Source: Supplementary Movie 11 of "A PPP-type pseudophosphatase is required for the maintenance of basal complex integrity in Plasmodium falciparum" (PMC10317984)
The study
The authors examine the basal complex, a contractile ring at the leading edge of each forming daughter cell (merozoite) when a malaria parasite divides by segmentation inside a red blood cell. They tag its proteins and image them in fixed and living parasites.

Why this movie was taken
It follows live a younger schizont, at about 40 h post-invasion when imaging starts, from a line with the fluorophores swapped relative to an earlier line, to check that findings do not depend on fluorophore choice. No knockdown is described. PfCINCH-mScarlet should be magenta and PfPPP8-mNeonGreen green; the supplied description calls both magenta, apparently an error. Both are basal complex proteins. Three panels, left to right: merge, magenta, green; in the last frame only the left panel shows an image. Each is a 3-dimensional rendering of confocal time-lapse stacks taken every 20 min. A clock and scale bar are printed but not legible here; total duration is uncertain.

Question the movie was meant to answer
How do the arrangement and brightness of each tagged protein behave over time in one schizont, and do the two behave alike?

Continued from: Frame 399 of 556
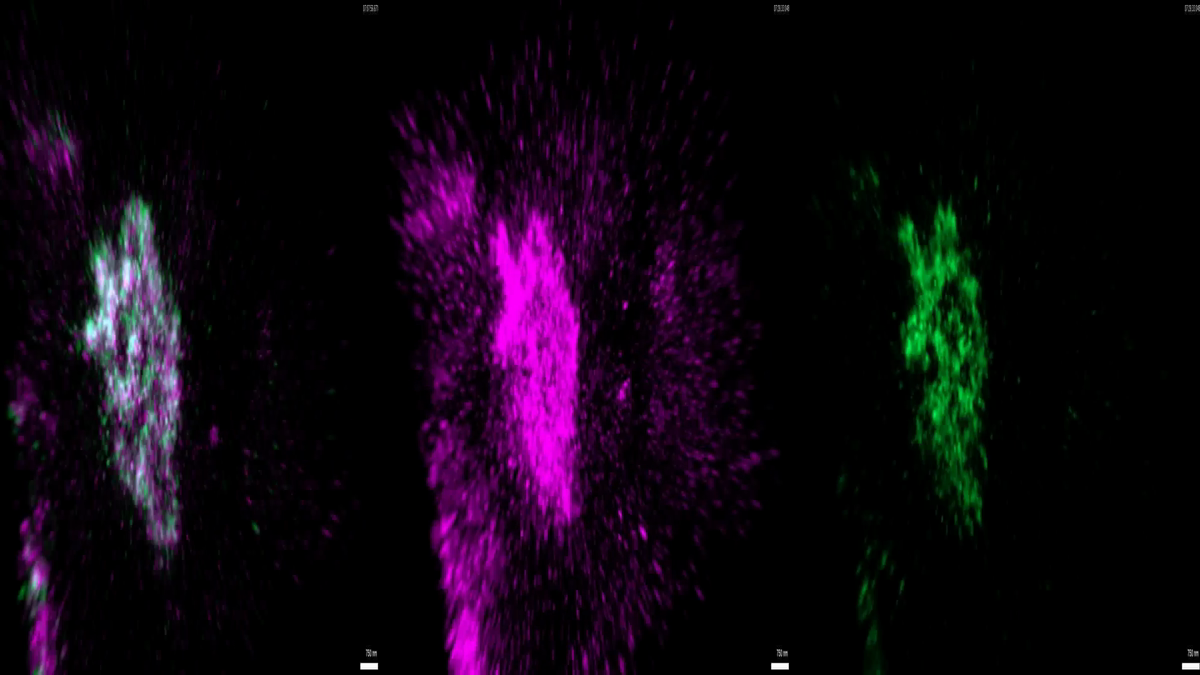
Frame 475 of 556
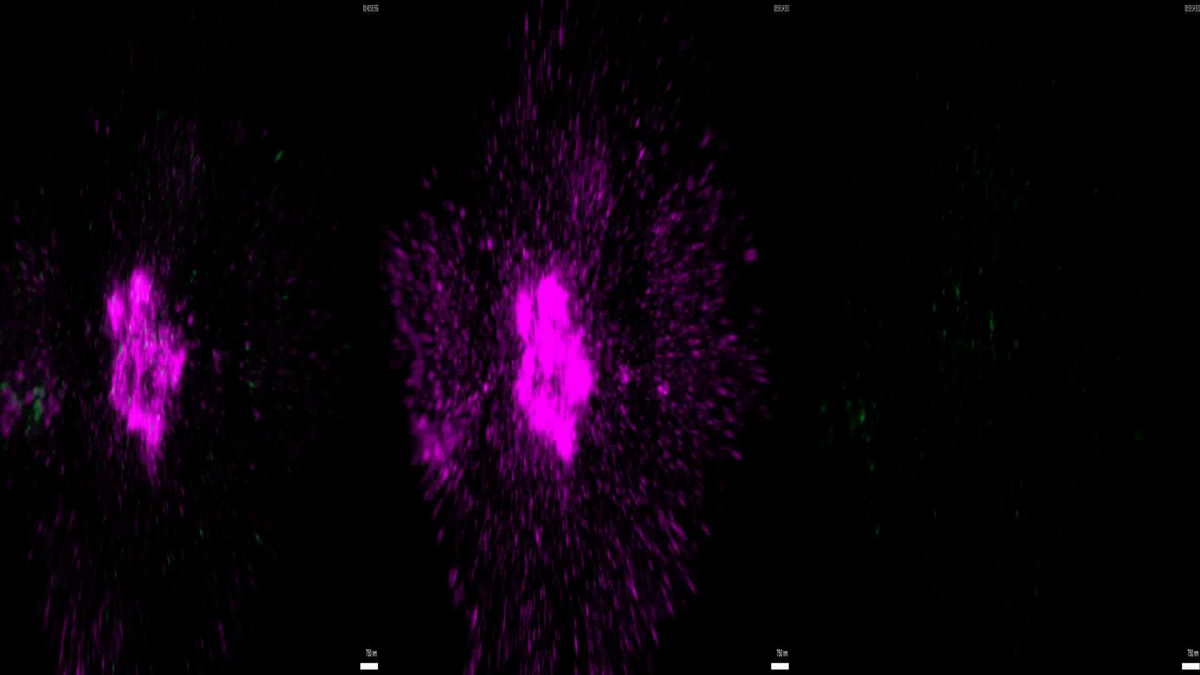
The two proteins now part ways: PfPPP8 leaves the basal complexes, or stops being detectable there, while PfCINCH stays as the ring layer draws in. The layer shortens in steps to roughly 60% of its former length, starting while PfPPP8 is still bright. PfPPP8 then fades over several probable 20-min time points, from a bright mesh to faint grains to almost nothing. PfCINCH remains intense and denser, with a few small gaps. The compact PfCINCH-channel spot stays beside the layer, so turning alone is unlikely.

This is the best evidence so far for late-segmentation contraction, though single rings are not resolved and daughters packing together could contribute. PfPPP8 may be released or degraded once expansion is over, which would mean it is not needed in large amounts for final narrowing. Bleaching fits less well, because PfPPP8 held steady earlier and a faint PfPPP8-channel patch persists outside the schizont, though that patch could be autofluorescence. The lagging merged panel also ends with PfCINCH alone.

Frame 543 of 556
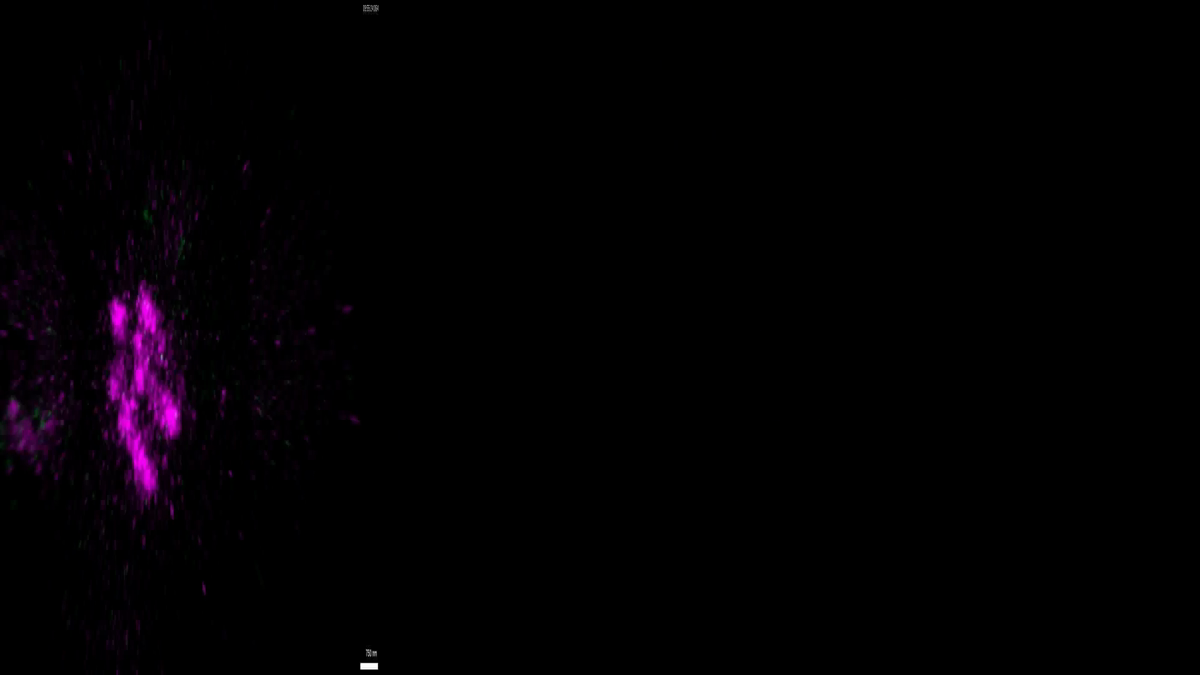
The daughters separate and then scatter, most likely by egress, still carrying PfCINCH. Over three time points the PfCINCH layer, about 3 µm across, goes from a dense, nearly solid body to clumps divided by dark gaps, without shortening further. This fits neighbouring daughters coming apart, each with a compact late ring, though a modest loss of PfCINCH or bleaching could also open the gaps. Then, in one step at 10 h 14 min on the movie's clock, the PfCINCH-only view breaks into about a dozen separate bright patches spread over roughly 7 µm. The view does not turn at that step, so the daughters themselves have moved. Rupture of the red blood cell is not labelled, and a schizont makes more merozoites than this, so some patches are probably clumps and others may have left the imaged volume.

In other work the basal complex stays as a basal ring on released merozoites (PMC11175456), which fits PfCINCH persisting on the patches. PfPPP8 shows only scattered grains that trace neither the clumps nor the patches, so its loss appears lasting.

The merged panel lags by one time point and still shows the intact, clumped group. The final blank single-channel panels are the end of those sequences, not protein loss.

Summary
A *P. falciparum* schizont divides one shared cytoplasm into many merozoites. As known from other work, a basal complex at each daughter's leading edge expands, then contracts. Imaging starts at about 40 h; the movie's clock advances 18 min 36 s per time point and ends at 10 h 14 min, and many frames between show only rotation. At frame 1, PfPPP8 marks a few compact patches with faint PfCINCH. They open into loops, and between 1 h 33 min and 2 h 10 min (frames 69–99) a two-lobed oval gives way to two touching rings of about 0.75 µm, probably a ring doubling as nuclei finish dividing. Through frames 177–383 the rings multiply into a crowded, cup-like layer, with several rings near 1 µm across by 6 h 49 min, and PfCINCH rises above its speckle on the same rings. From 7 h 07 min the layer shrinks, reaching about 60% of its 7 h 26 min length by 8 h 59 min. PfPPP8 fades to almost nothing between about 7 h 45 min and 8 h 40 min, while PfCINCH remains. PfCINCH then forms clumps, and at 10 h 14 min (frame 534) these scatter, most likely merozoite egress. The shrinkage fits contraction, but daughters packing together could contribute.

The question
The two proteins share location: PfPPP8 resolves as open rings (frame 177), and PfCINCH shows the same layer and several of the same rings by frames 361–376. Their brightness does not behave alike. PfPPP8 brightens early, holds, then is lost as the layer shrinks; PfCINCH becomes prominent later, concentrates as the layer shrinks, and persists through dispersal. Early agreement is weaker because PfCINCH is noisy, and single rings cannot be followed through closure. The companion movies support independence from the fluorophore. In Movie 10 (same tags, older schizont), PfPPP8 vanishes while PfCINCH stays and then scatters. In Movie 7 (tags swapped), PfPPP8 fades from the older schizont while it grows in the younger neighbour imaged beside it, which argues against bleaching as the cause.

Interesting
1. PfPPP8 is lost after the layer begins shrinking. It may act during expansion or early contraction and then be released or degraded. I am confident of the signal loss, not its mechanism. Blotting tightly timed schizonts and depleting PfPPP8 at different stages would test this.

2. PfCINCH becomes prominent later than PfPPP8. Between 5 h 34 min and 6 h 49 min it brightens by about a third while PfPPP8 stays level, suggesting rings keep adding PfCINCH as they mature; the rise after that is better explained by the same protein packing into less area. Movie 9, with tags swapped, also shows PfCINCH still rising after PfPPP8 has peaked. Confidence is moderate, because noise, overlap and late display saturation limit measurement. Calibrated measurements per ring would test it.

3. PfPPP8 fades across the whole layer over the same few time points, with no obvious bright subset left behind. A signal shared through the common cytoplasm could coordinate daughters, or rings could simply be of similar age. Confidence is low to moderate because single rings are unresolved then. Faster, higher-resolution imaging would compare loss times between rings.

4. Rings appear to double early on. In fixed parasites, rings at dividing nuclei seem to break and reseal as pairs (PMC10727503); this may be the same process live, but the 18.6-min gaps prevent tracking one ring through it. Faster imaging with a spindle marker would test it.

